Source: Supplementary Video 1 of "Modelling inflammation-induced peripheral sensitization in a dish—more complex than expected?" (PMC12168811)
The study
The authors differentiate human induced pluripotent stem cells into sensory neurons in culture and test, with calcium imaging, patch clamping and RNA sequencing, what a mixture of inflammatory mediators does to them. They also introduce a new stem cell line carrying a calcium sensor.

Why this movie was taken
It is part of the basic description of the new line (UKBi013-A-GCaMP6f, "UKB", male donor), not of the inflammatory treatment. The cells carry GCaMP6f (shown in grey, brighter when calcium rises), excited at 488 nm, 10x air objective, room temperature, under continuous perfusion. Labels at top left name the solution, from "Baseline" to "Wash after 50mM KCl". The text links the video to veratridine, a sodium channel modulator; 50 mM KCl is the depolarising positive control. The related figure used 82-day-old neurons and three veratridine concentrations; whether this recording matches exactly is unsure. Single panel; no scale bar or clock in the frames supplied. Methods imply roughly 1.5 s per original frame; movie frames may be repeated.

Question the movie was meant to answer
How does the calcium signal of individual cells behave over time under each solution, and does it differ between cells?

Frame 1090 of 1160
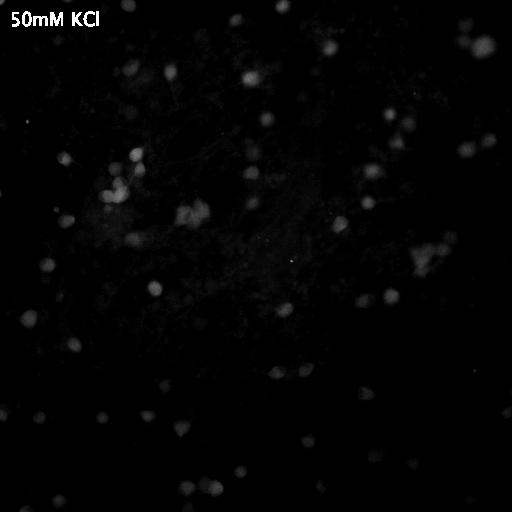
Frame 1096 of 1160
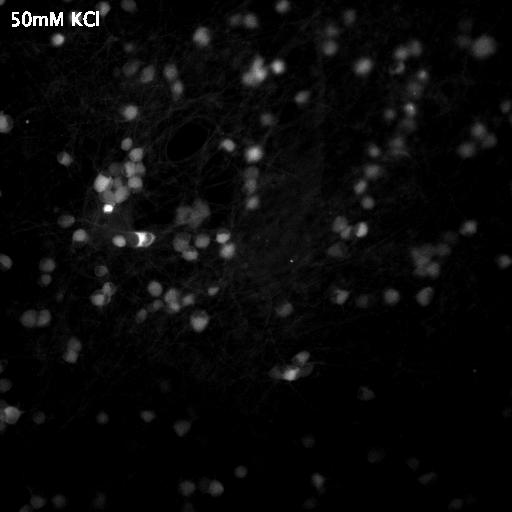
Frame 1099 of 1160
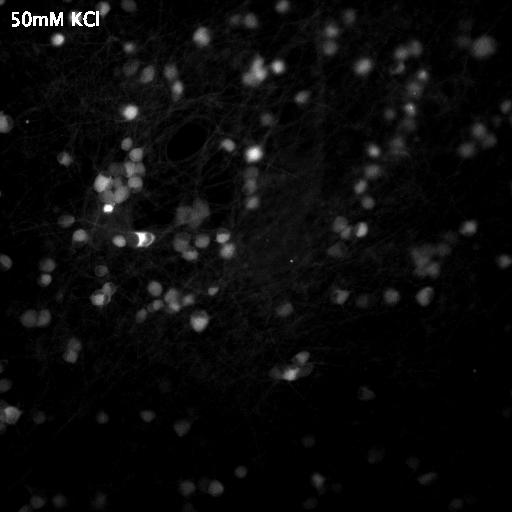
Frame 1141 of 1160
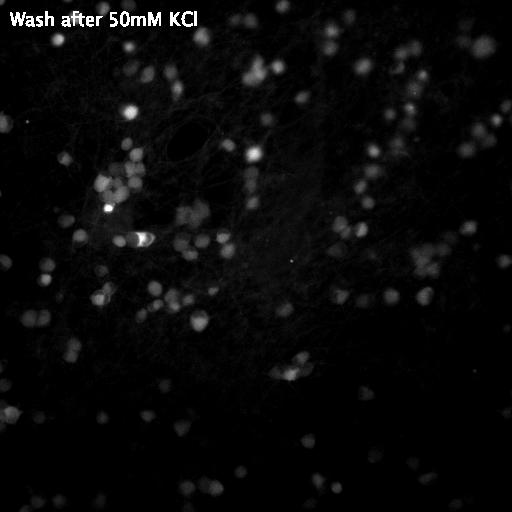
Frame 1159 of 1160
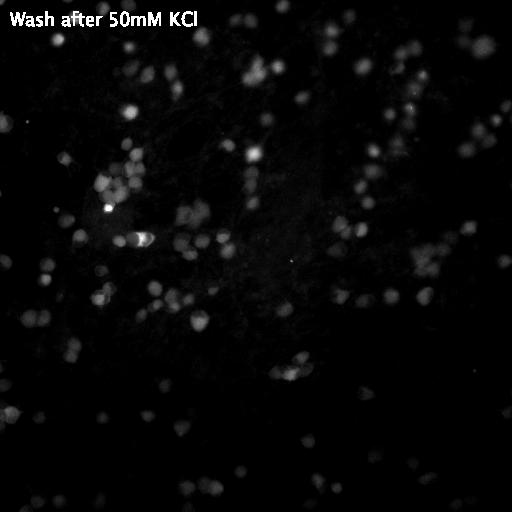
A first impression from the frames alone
The depolarising control lowers calcium in some plateau cells, which rebound as KCl leaves. Seen (notes 17-19): about a quarter of the still-raised cells dim by more than a tenth while KCl acts. Three early 10 µM responders lose a third to a half and brighten again as the neurites dim. Sensor saturation cannot make a signal fall, and the rebound argues against bleaching or cell death. Inference: the plateau is fed by voltage-gated channels that stronger depolarisation inactivates or by a smaller driving force for calcium entry; stimulated extrusion is another option. In practice, a cell could be scored KCl-negative after veratridine despite working calcium channels.

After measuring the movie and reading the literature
KCl lowers calcium in some veratridine-treated neurons
In one recording of human stem-cell-derived sensory neurons, a potassium pulse meant to raise calcium instead lowered the calcium-sensor signal in at least 9 of 59 cells still bright from veratridine, and the signal came back as the potassium was washed away; the cause was not tested.

What could not be tested comes first: there is one recording with one KCl pulse, and no voltage, channel blocker, sodium-matched solution or reference dye. The fall is therefore established only as a fall of the sensor signal.

Veratridine keeps sodium channels open and leaves many of these neurons bright for minutes. The final 50 mM KCl lights up neurites and many dark cells, as intended. Among 59 cells still raised, nine dim and recover by more than a tenth in two separate analyses, which give 10 and 11 cells. Most of the others stay flat and about ten rise. Four cells lose about half. The fall builds up as KCl reaches the field, with no rise before it, and half-recovery falls at frames 1135-1139 while neurites are dimming. Matched windows elsewhere contain at most two dip-and-rebound cells. A dip without recovery is common elsewhere, so the "quarter of cells" (13 of 59) that dim should not all be credited to KCl. The field does not move and outlines stay.

The proposed cause cannot be decided. Stronger depolarisation could inactivate calcium channels, reduce the driving force or stop firing; published work supports such effects in other settings. Three measurements speak against a simple version. Veratridine at 50 µM raised the signal in all 11 cells of the second count. Part of the fall starts shortly before the KCl rise. Dip size does not follow plateau height. The KCl solution also has 45 mM less sodium chloride, which could weaken a sodium-fed plateau; the first reader did not consider this. I give the voltage-based group about 50% and sodium about 20%. A link to early 10 µM responders is not established: three lose about half, but p=0.11.

The practical warning needs a correction. A rough version of the authors' live-cell rule fails all 13 dippers, but also most of the 59 raised cells. The plateau hides the KCl response whether or not the cell dips. The authors' raw traces may score differently.

The paper's Figures 2, 3 and 7 and the text read do not show or mention a fall; Figure 3 shows upward bumps on plateaus. The closest assay, in mouse neurons, defines the KCl response as an increase. Ten searches limited to open titles and abstracts found no report of the inverted response. A KCl pulse on the plateau with sodium held constant, with and without calcium channel block, would settle the main question.

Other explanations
- Lower sodium in the KCl solution (95 against 140 mM NaCl), which weakens a sodium-fed plateau. For: it is present only with KCl, could account for the early part of the fall, and is compatible with veratridine raising the signal. Against: low outside sodium also favours reverse Na/Ca exchange. About 20%. Needs a sodium-matched control; cannot be run.
- Cell-specific pH or other non-calcium effect on GCaMP6f. Against: 36 raised cells stay flat, which excludes only a general effect. About 12%. Needs a reference fluorophore; cannot be run.
- Stimulated extrusion or mitochondrial uptake. Against: no preceding rise above 2.1 SD at about 2.9 s sampling; a faster one could be missed. About 10%.
- Focus, volume or display artefact. Against: shift 0.2 px or less, kept outlines, flat neighbours. Small single-cell volume change not excluded. About 6%.
- Chance: sham windows give 0-2 dip-and-rebound cells. About 2%.

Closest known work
Nearest assay: PMC5364547 (opened, passages read; its figures not seen). Mouse DRG neurons, veratridine, slow decay over 15-40 min, 40 mM KCl at the end, response defined as an increase. What is left as new: a reversible fall during KCl in some plateau cells, in human iPSC neurons.
Nearest mechanism:
- PMC3499395 (opened): aortic muscle, bell-shaped sustained L-type entry, calcium declining from its KCl-evoked peak. Differs: other cell, no veratridine, no fall below a pre-existing plateau in the passages read.
- PMC7711227 (opened): high K+ silences neurons but keeps calcium raised, so opposite in sign.
Others opened: PMC12898086, K+ pulse before veratridine in chromaffin cells; PMC10671062, not close. Not opened: PMC9396413 (abstract opening only), weaker response to a later stimulus after mild depolarisation.

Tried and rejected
- Drift or refocus: 0.2 px or less.
- Bleaching or death: excluded by rebound.
- General solution-exchange effect: 36 cells flat.
- "Dip alone" as a marker of the KCl effect: rejected, common in shams.
- Enrichment among 10 µM responders: withdrawn, p=0.11 for dip with rebound.
- Dip against plateau height or 50 µM response: none. Against plateau remaining from the 30 µM peak: rho 0.47, possibly sensor desaturation.
- More plateau flicker before KCl, as firing arrest might predict: relative noise 0.017 in dippers, 0.014 in flat cells; no clear difference, and sampling is too slow to see spikes.
- Speck (55,209), largest nominal dip: erratic throughout, dropped.
- (131,238) declines during 50 µM veratridine but not in KCl; not pursued.
- "The dip causes cells to be scored dead": too narrow. By a rough version of the authors' rule on display values all 13 dippers fail, but so do 42-43 of all 59 raised cells.

